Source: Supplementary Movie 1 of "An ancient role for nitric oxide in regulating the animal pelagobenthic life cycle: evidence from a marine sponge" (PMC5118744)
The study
The authors ask whether nitric oxide (NO) has a role in settlement and metamorphosis of larvae of the demosponge Amphimedon queenslandica. They use drugs that change NO levels or block ERK signalling, measure expression of the NO synthase gene, and stain living larvae for NO.

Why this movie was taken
To follow endogenous NO in living animals as they settle and start metamorphosis. Competent larvae (6–8 h after emerging from the parent) were incubated in the dark with 5 µM DAF-FM, a dye that becomes green fluorescent on reacting with NO, for 30 min, washed twice and kept in sea water. Green is the DAF-FM signal. The text describes tracing over the first hour of metamorphosis, when the larva attaches and begins to flatten. Frame interval and scale are not given; no clock or labels are visible in the two frames seen. Those frames differ greatly in view, so the movie may join several views or specimens; this is unsure, as is the orientation.

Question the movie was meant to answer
Where is the NO signal in the animal, and does its pattern change as metamorphosis begins?

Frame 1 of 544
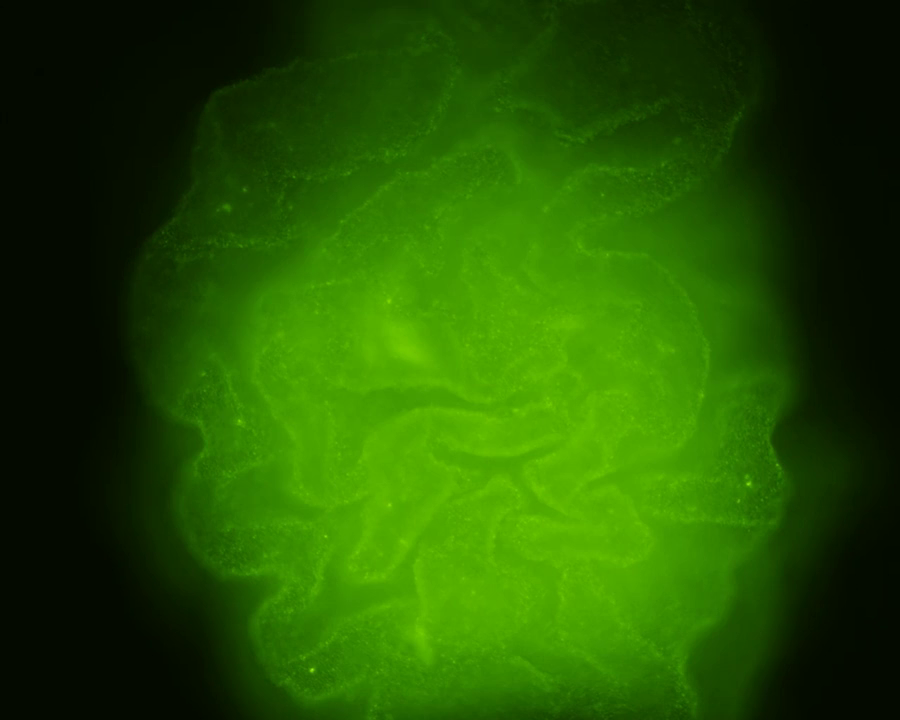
The animal is an *Amphimedon queenslandica* larva, which has neither neurons nor muscle. A ciliated outer epithelium, with scattered sensory-secretory flask and globular cells, encloses a subepithelial layer and an inner mass rich in archaeocytes and spicule-making cells. From other work, a competent larva responds to cues from coralline algae, attaches by its anterior pole, flattens and reorganises its layers into a juvenile body. Because NO is short-lived and crosses membranes, a local source can signal to nearby cells, which makes its location informative. The experiment asks which cells produce it, and whether that changes as metamorphosis starts.

Here the body surface is thrown into deep folds and lobes rather than the smooth ovoid of a swimming larva, so the epithelium is probably already buckling as the animal contracts or settles, although handling could also crumple it. DAF-FM signal is widespread, with fine puncta concentrated along the fold margins, suggesting NO-reacted dye in surface cells or their vesicles. The broad central glow may come from inner cells, but out-of-focus light from thick tissue and sponge autofluorescence could contribute. DAF-FM reacts irreversibly, so this signal records NO accumulated since loading, not its momentary level. One frame cannot establish the stage or pole.

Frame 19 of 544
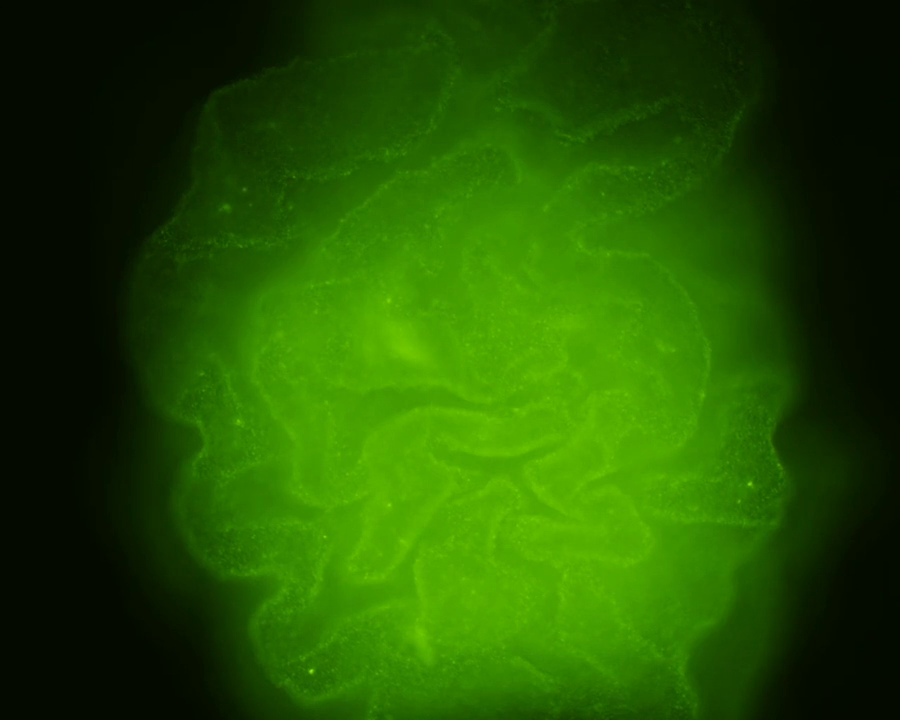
The animal holds its shape over this interval. Every major fold and lobe keeps its outline, and the DAF-FM puncta stay along the same fold margins. The body is not gliding or rotating as a freely swimming larva would, which fits attachment, although a larva held in place would look the same. The folds are therefore stable over these frames rather than a passing twitch. If they come from settlement, the reshaping is probably slow, by cells crawling and changing contacts, as expected in an animal without muscle. Because the puncta hold position on the surface, they are probably fixed to or inside cells rather than drifting.

No new NO source appears, and the signal does not spread into other tissue. The slight overall dimming is more likely bleaching than less NO, since the reacted dye does not revert. Without a frame interval, this stability cannot be turned into a rate.

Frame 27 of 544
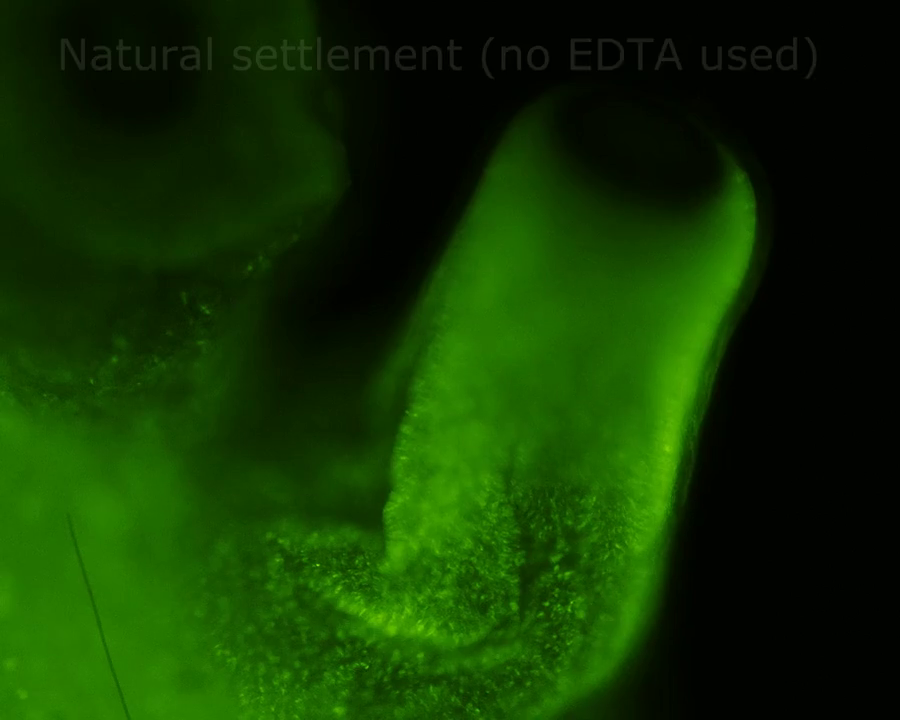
A different animal, which the caption says settled naturally without EDTA, is now attaching or about to attach, so the change from the folded body is a cut and not metamorphosis in progress. This larva keeps its elongated form, and its dark-capped free end probably carries the posterior pigment ring. That makes the opposite, creased and outturned end anterior, the pole known to attach, and its spreading would fit early flattening.

DAF-FM signal resolves there into dense, separate bright spots the size of cells or smaller, a pattern that fits NO-producing surface cells, perhaps flask cells. The flank also fluoresces strongly, though its epithelium is seen edge-on. Sharper focus could exaggerate the anterior enrichment, and pigment could hide signal posteriorly. Neighbouring tissue also glows, but its identity is unclear.

The caption weakens my earlier reading: the first specimen's folds may reflect EDTA treatment rather than settlement.

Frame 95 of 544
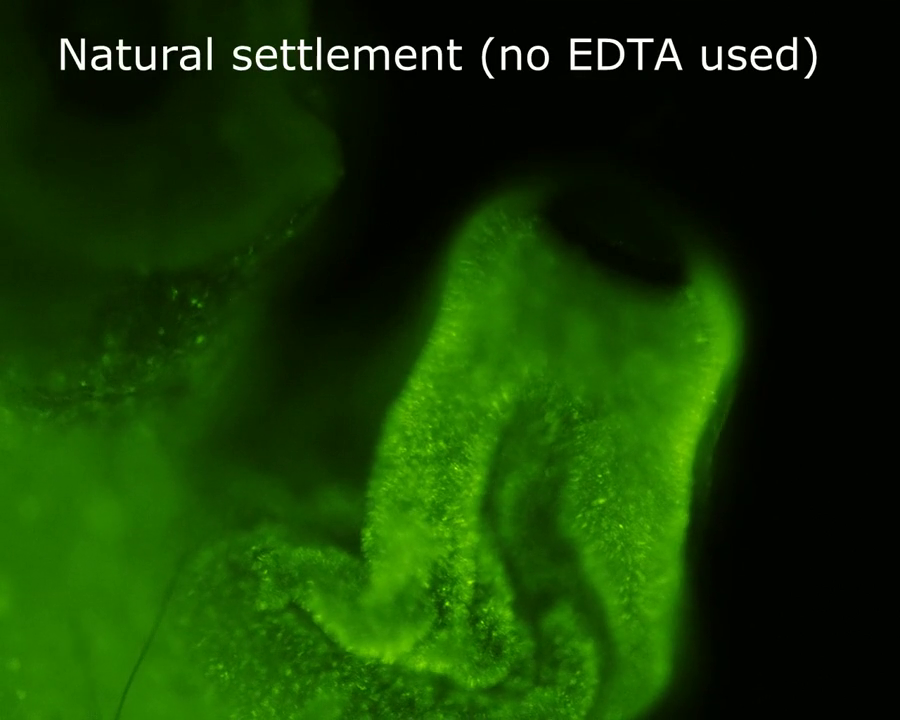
The larva shortens along its anterior-posterior axis and buckles as it settles, then partly recovers. After a brief small stretch, the pigmented posterior end sinks toward the anterior base, which stays nearly in place. The body loses about a fifth of its projected length by frame 50, while the anterior crease deepens into a long furrow up the flank. It holds there until about frame 72, then slowly lengthens again, regaining about a fifth of the loss. Without muscle, the force probably comes from actomyosin in epithelial or inner cells, with surplus surface folding as the body shortens and easing as tension drops. Tilting could exaggerate both movements, but not easily explain the furrow.

DAF-FM puncta now resolve along the furrow margins and on both sides up to the shoulders beside the pigment ring, many as short streaks set perpendicular to the surface. That suits elongated epithelial cells, such as flask cells. The diffuse glow below the ring also rises by about a fifth, while the anterior flank and the glowing neighbouring sheet stay level, so a general exposure change is unlikely. NO production may be spreading posteriorly, but tissue moving into focus and bunching as the body shortens could equally reveal dye that had already reacted.

Folding without EDTA means the first specimen's folds need not be a treatment effect, as I suggested.

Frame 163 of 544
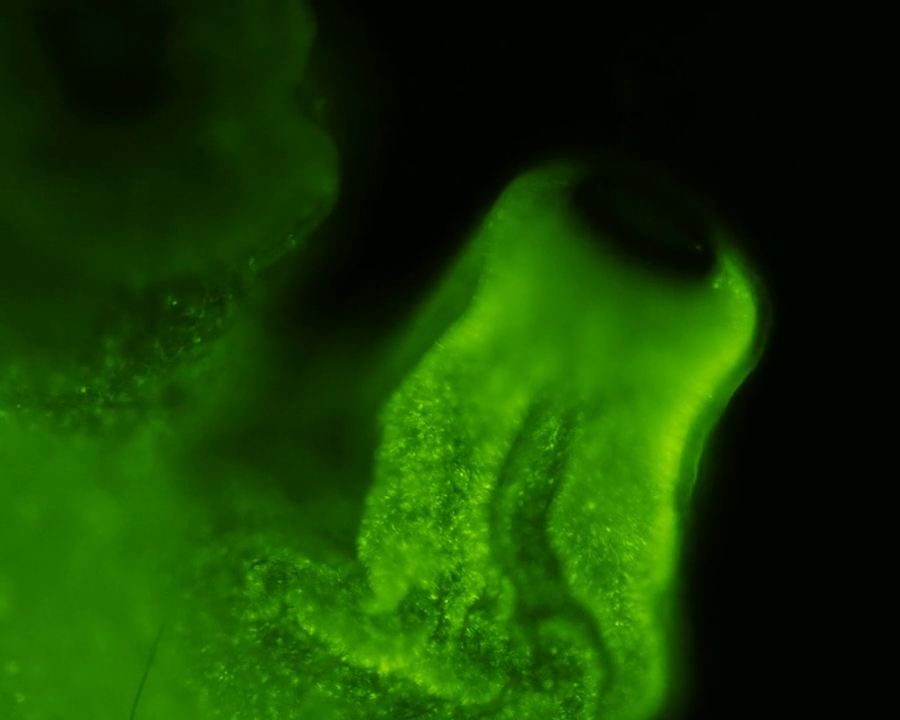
The larva is straightening on its anterior base and bending sideways. The pigmented posterior end rises again rather than sinking, so that by about frame 147 the body has regained roughly half of the length it lost earlier, and it leans away from the punctate flank. The flanks draw in below the pigment ring, and the lips of the furrow become rounder and closer. The early shortening was therefore partly reversible, as expected if cell tension rises and relaxes before the shape is fixed, although the posterior pole turning edge-on to the viewer would also lengthen the outline. Flattening of the whole body has yet to show. At the base, the outturned anterior rim loses its sharp edge and merges with the punctate tissue around it, perhaps as it spreads over the substrate.

DAF-FM puncta now mark the furrow floor and a small patch beside the pigment ring, but they fade from the upper flank. Reacted dye does not revert, so that loss is probably tissue tilting out of focus. Meanwhile the diffuse glow below the ring gains about another fifth, with the anterior flank level. That rise keeps a posterior increase in reacted dye possible, but a thicker or out-of-focus layer of labelled tissue could produce it. A dim layer outside the outer flank could be cilia, lifted epithelium or body wall behind.

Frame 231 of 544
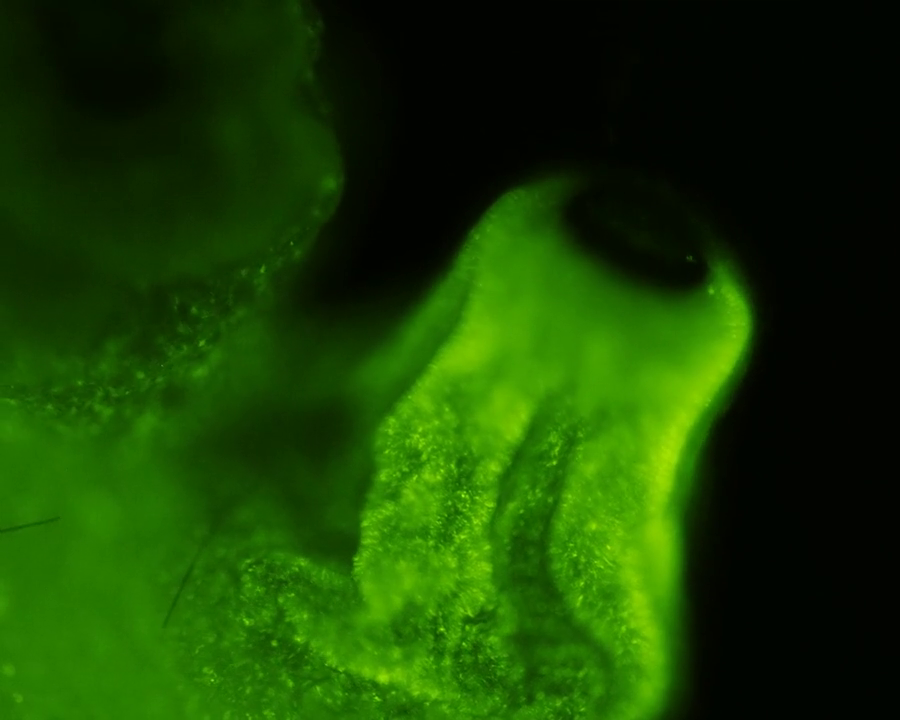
The settling larva has nearly stopped changing shape, and what remains is slow remodelling near its anterior base. The pigmented posterior end sinks only slightly while the basal ridge shifts the same way. This looks more like the whole body settling or tilting than further shortening. Beside the base, the bulge that overlapped the furrow gradually recedes, and the lower furrow opens to expose more of its floor. The lips are therefore no longer closing there, as I described earlier. Cells at the base may be spreading outward and easing the fold, although rotation could open it to view in the same way.

DAF-FM puncta stay on the anterior flank, furrow lips and floor, without advancing posteriorly, and the patch beside the pigment ring thins. The diffuse glow below the ring nevertheless rises by roughly a seventh, about twice the gain on the anterior flank, while the neighbouring glowing sheet stays constant. Because the body hardly deforms here, new folding explains this rise less easily than before, so continued reaction of dye with NO is a real possibility, though tissue tipping slowly toward the lens could also add light. The dim layer along the outer flank waxes and wanes, so it is not evidence of epithelium steadily lifting.

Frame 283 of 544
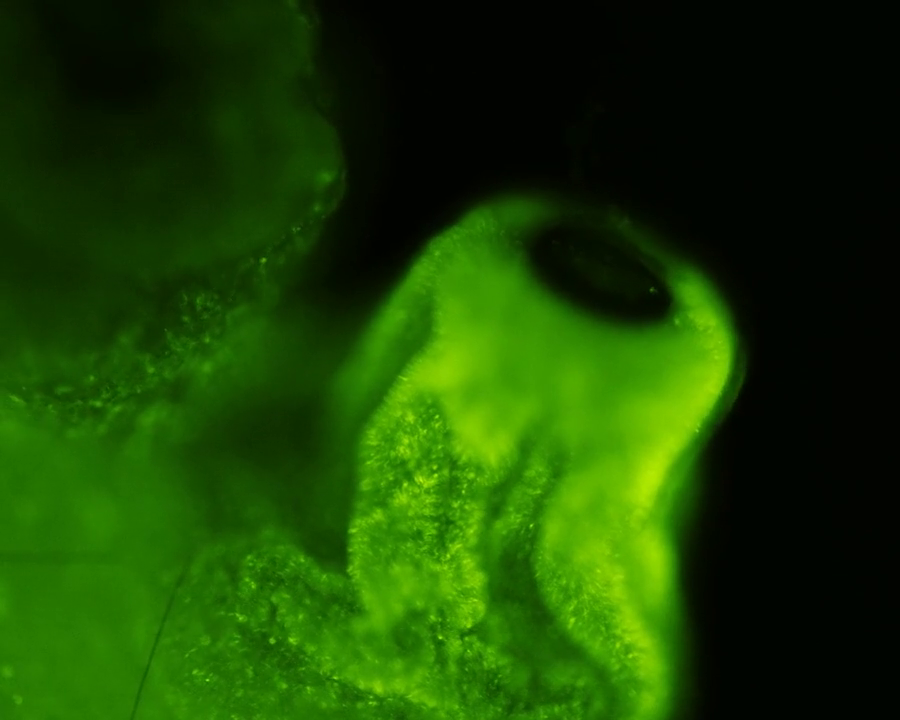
The larva is compressing again: the pigmented posterior end sinks gradually and leans over the anterior base, which barely moves. The slowdown I noted was therefore a pause rather than the end of shape change. The body below the pigment ring broadens and bulges, while the outer flank bends more sharply inward above the base. Smooth posterior tissue now descends over the top of the furrow and the punctate flank, shortening the visible furrow and making that border look like a transverse fold. Actomyosin tension or cell rearrangement is probably drawing the posterior down, with surplus surface buckling where it meets the anchored base. The pigment ring opens from a narrow to a fuller ellipse, so the posterior pole is also tipping toward the viewer, which adds to both effects.

DAF-FM puncta stay dense on the anterior flank but blur on the upper furrow lip, probably as that tissue leaves focus. Those beside the pigment ring become clearer again, so their earlier thinning was not evidence of lost NO production. The smooth posterior tissue brightens only a little more, yet its glow now matches that of the punctate flank, which it lay well below when this larva first appeared. No separate new source stands out; the gain is diffuse, and depth of tissue cannot be told from dye reaction here.

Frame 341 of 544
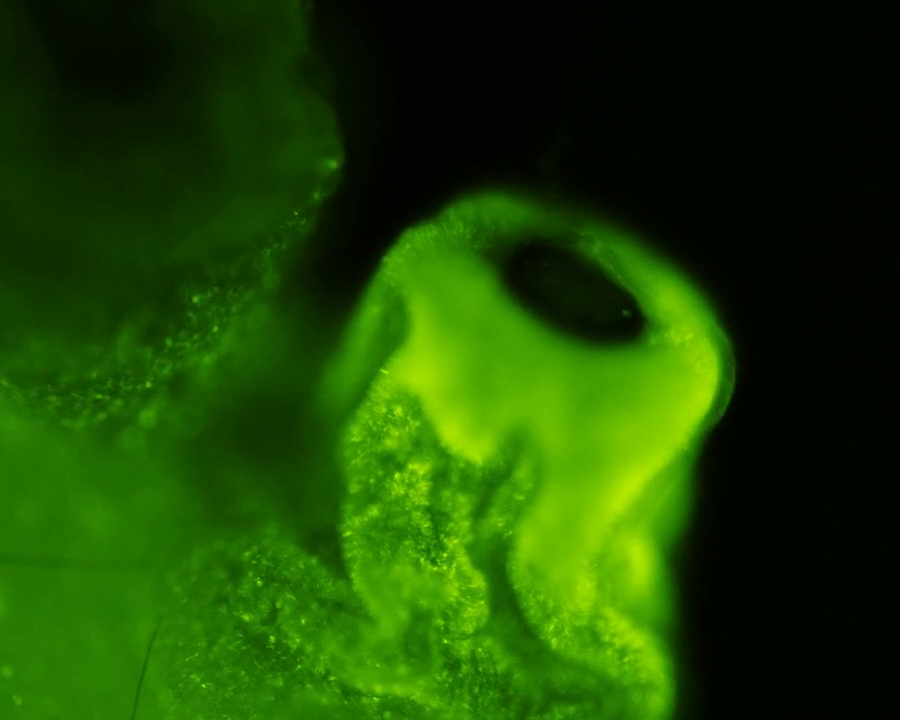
The larva is folding over its anchored anterior base rather than steadily shortening. The pigmented posterior end drifts toward the punctate flank and sinks a little, moving in several small steps spread over the interval. Behind the pigment ring, more of the far rim comes into view, so the posterior pole is probably still tipping toward the viewer. Bending is still real: the furrow narrows as its outer lip advances at a nearly even pace, and the outer flank creases more sharply above a rounded basal lobe. Unequal contraction or cell rearrangement between the flanks would fit. Beside the base, the punctate ridge loses relief, perhaps as cells flatten onto the substrate, though softer focus could contribute.

DAF-FM puncta persist on the anterior flank, and fine streaks and spots show clearly on the posterior shoulders on both sides of the ring. The smooth region between may thus be out of focus rather than lacking NO-reacted cells, which weakens the case for strictly anterior enrichment. That region also brightens by about an eighth and now outshines the punctate flank, which does not change in step. Continued dye reaction in posterior tissue would do this, but so would more labelled tissue stacked along the line of sight as the pole tips.

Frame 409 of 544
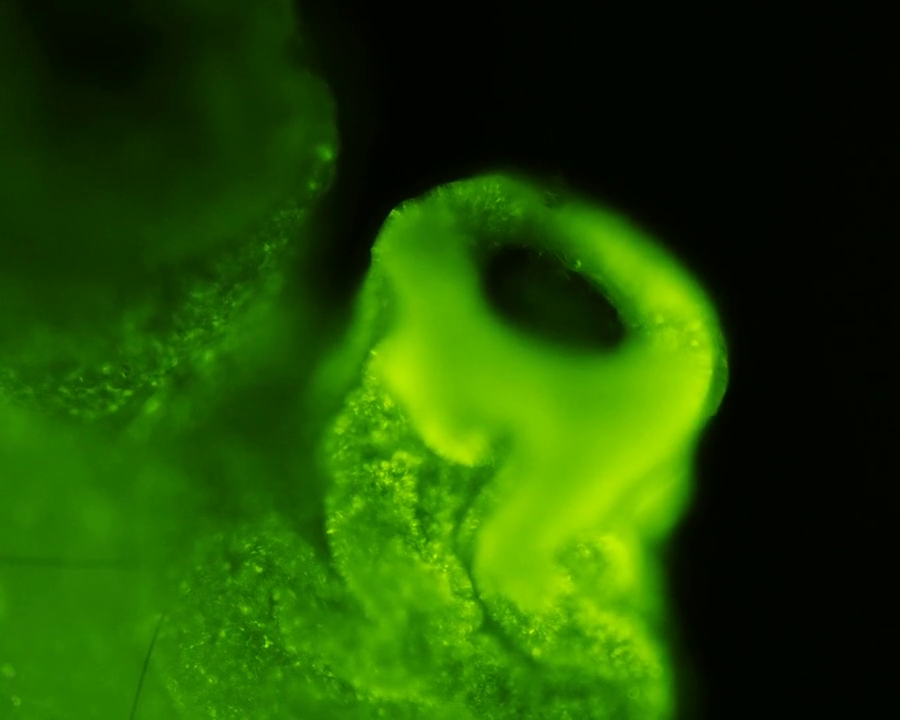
The larva keeps folding onto itself over its attached anterior base, and the furrow is now almost shut. Its outer lip moves toward the punctate flank at a steady pace until the channel becomes a thin cleft. Even motion without a final jump suits slow contraction or cell rearrangement between the flanks better than a sudden collapse, and it crowds the surplus epithelium into contact; whether the lips fuse or merely touch cannot be seen. On the outer flank, the rounded basal lobe stands out more clearly beneath the crease.

The pigmented end has almost stopped sinking. Its ring keeps much the same shape, but more of the wall behind it rises into view, strengthening the case for the posterior tipping toward the viewer.

That tipping exposes DAF-FM streaks on the posterior shoulder, set perpendicular to the surface like those anteriorly, and small spots at the ring's edge. NO-reacted cells are thus probably present at both ends, although focus, not new production, may explain their appearance. The smooth tissue below the ring gains about another tenth in glow while the punctate flank stays level, so it is now nearly a third brighter than that flank; when this larva first appeared, it was well under two-thirds as bright.

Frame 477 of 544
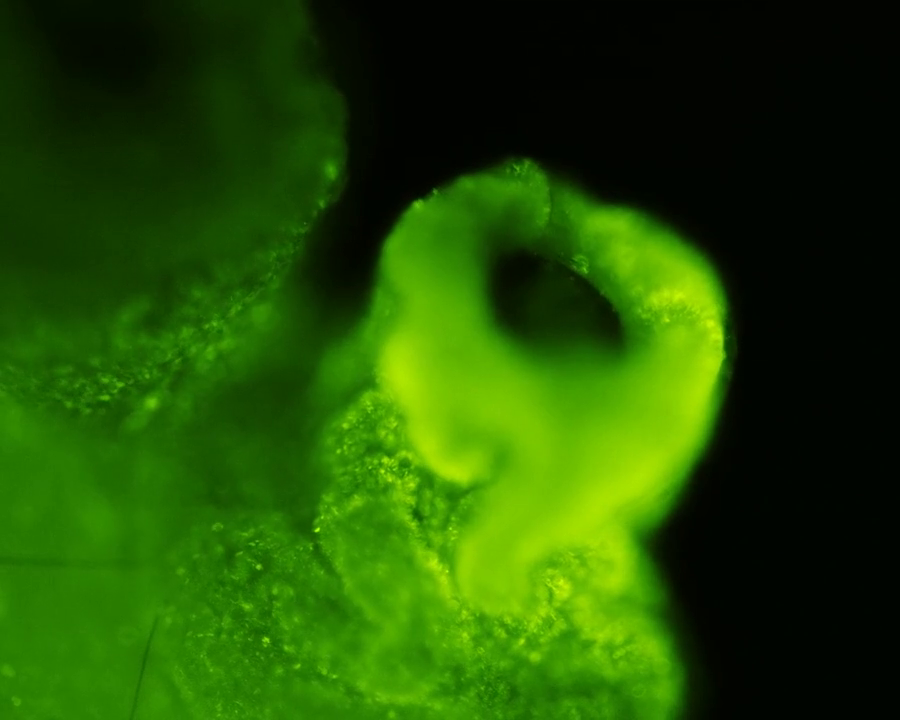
The larva is still folding over its attached base, and the posterior end now buckles too. A small crease appears early in the posterior margin beside the pigment ring, then sharpens as the tissue on either side bulges. The dark pigmented field shortens by about a tenth along its long axis as this tissue crowds it. Surplus epithelium probably gathers there as the body contracts, although tipping could expose an existing fold. The smooth outer lip slides gradually across the punctate flank and hides the lower cleft, while a pocket remains open above. The furrow that I described as almost shut is therefore closing at least partly by overlap, not by its edges meeting.

The anterior base widens slightly while the pigmented end no longer sinks, which would fit early spreading over the substrate, though bulging under load is possible.

DAF-FM streaks sharpen along one posterior shoulder, and a cell-like spot appears at the ring's edge. Since the tissue there gains detail generally, improved focus remains likelier than new NO production, but NO-reacted cells clearly reach the posterior end. The glow of the smooth tissue below the ring has stopped rising, at about the time the posterior stops sinking and tipping. That timing favours a contribution from changing tissue depth, though NO production could also have slowed or dye run short.

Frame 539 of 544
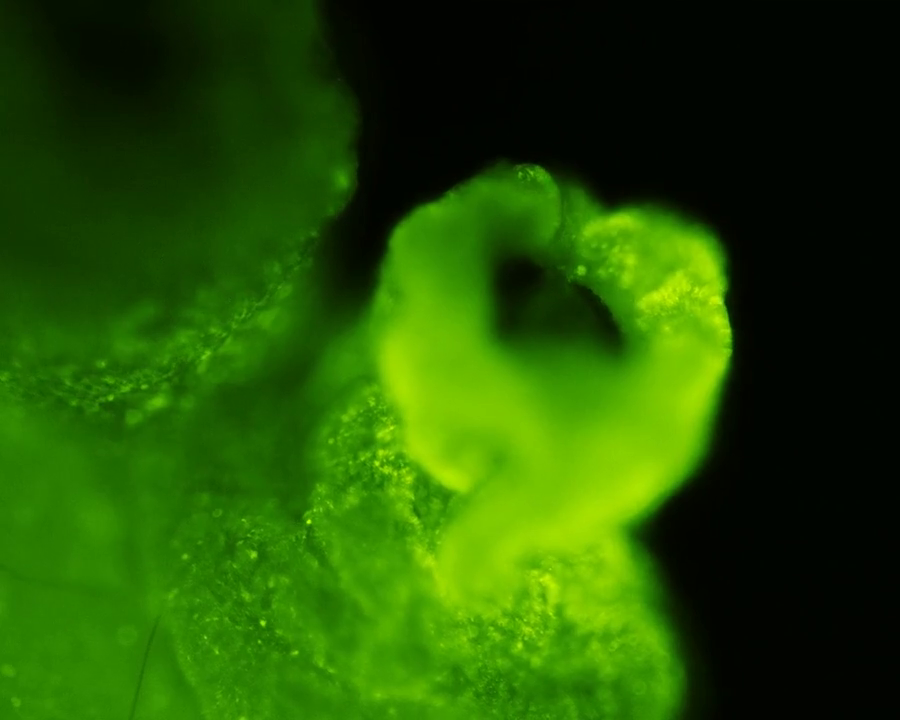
The larva keeps crumpling its posterior end while its base stays anchored. The shoulder beside the pigment ring gradually bulges into a squarer lobe, and the crease next to it opens into a notch, most clearly toward the end. The pigmented field between them shrinks by about a fifth and turns angular as glowing tissue encroaches on it. A growing bulge beside a deepening crease and a narrowing pole support real buckling over mere exposure of an old fold, probably as contracting or rearranging cells crowd the epithelium. The outer lip slides slightly further over the punctate flank and narrows the remaining pocket, so closure by overlap continues. The base barely widens, giving little support to the spreading I suggested; the larva folds but has not visibly flattened into a disc.

On the posterior lobe, DAF-FM signal resolves into more spots and coarser clumps, perhaps because folding stacks labelled cells. Anterior puncta soften slightly meanwhile, so a shift in tissue relative to focus remains likelier than NO production moving posteriorly. The smooth tissue below the ring keeps its brightness without further gain. NO-reacted cells occur at both ends; the diffuse signal has shifted in balance toward the posterior since this larva appeared, but this view cannot separate new NO from changed tissue depth.

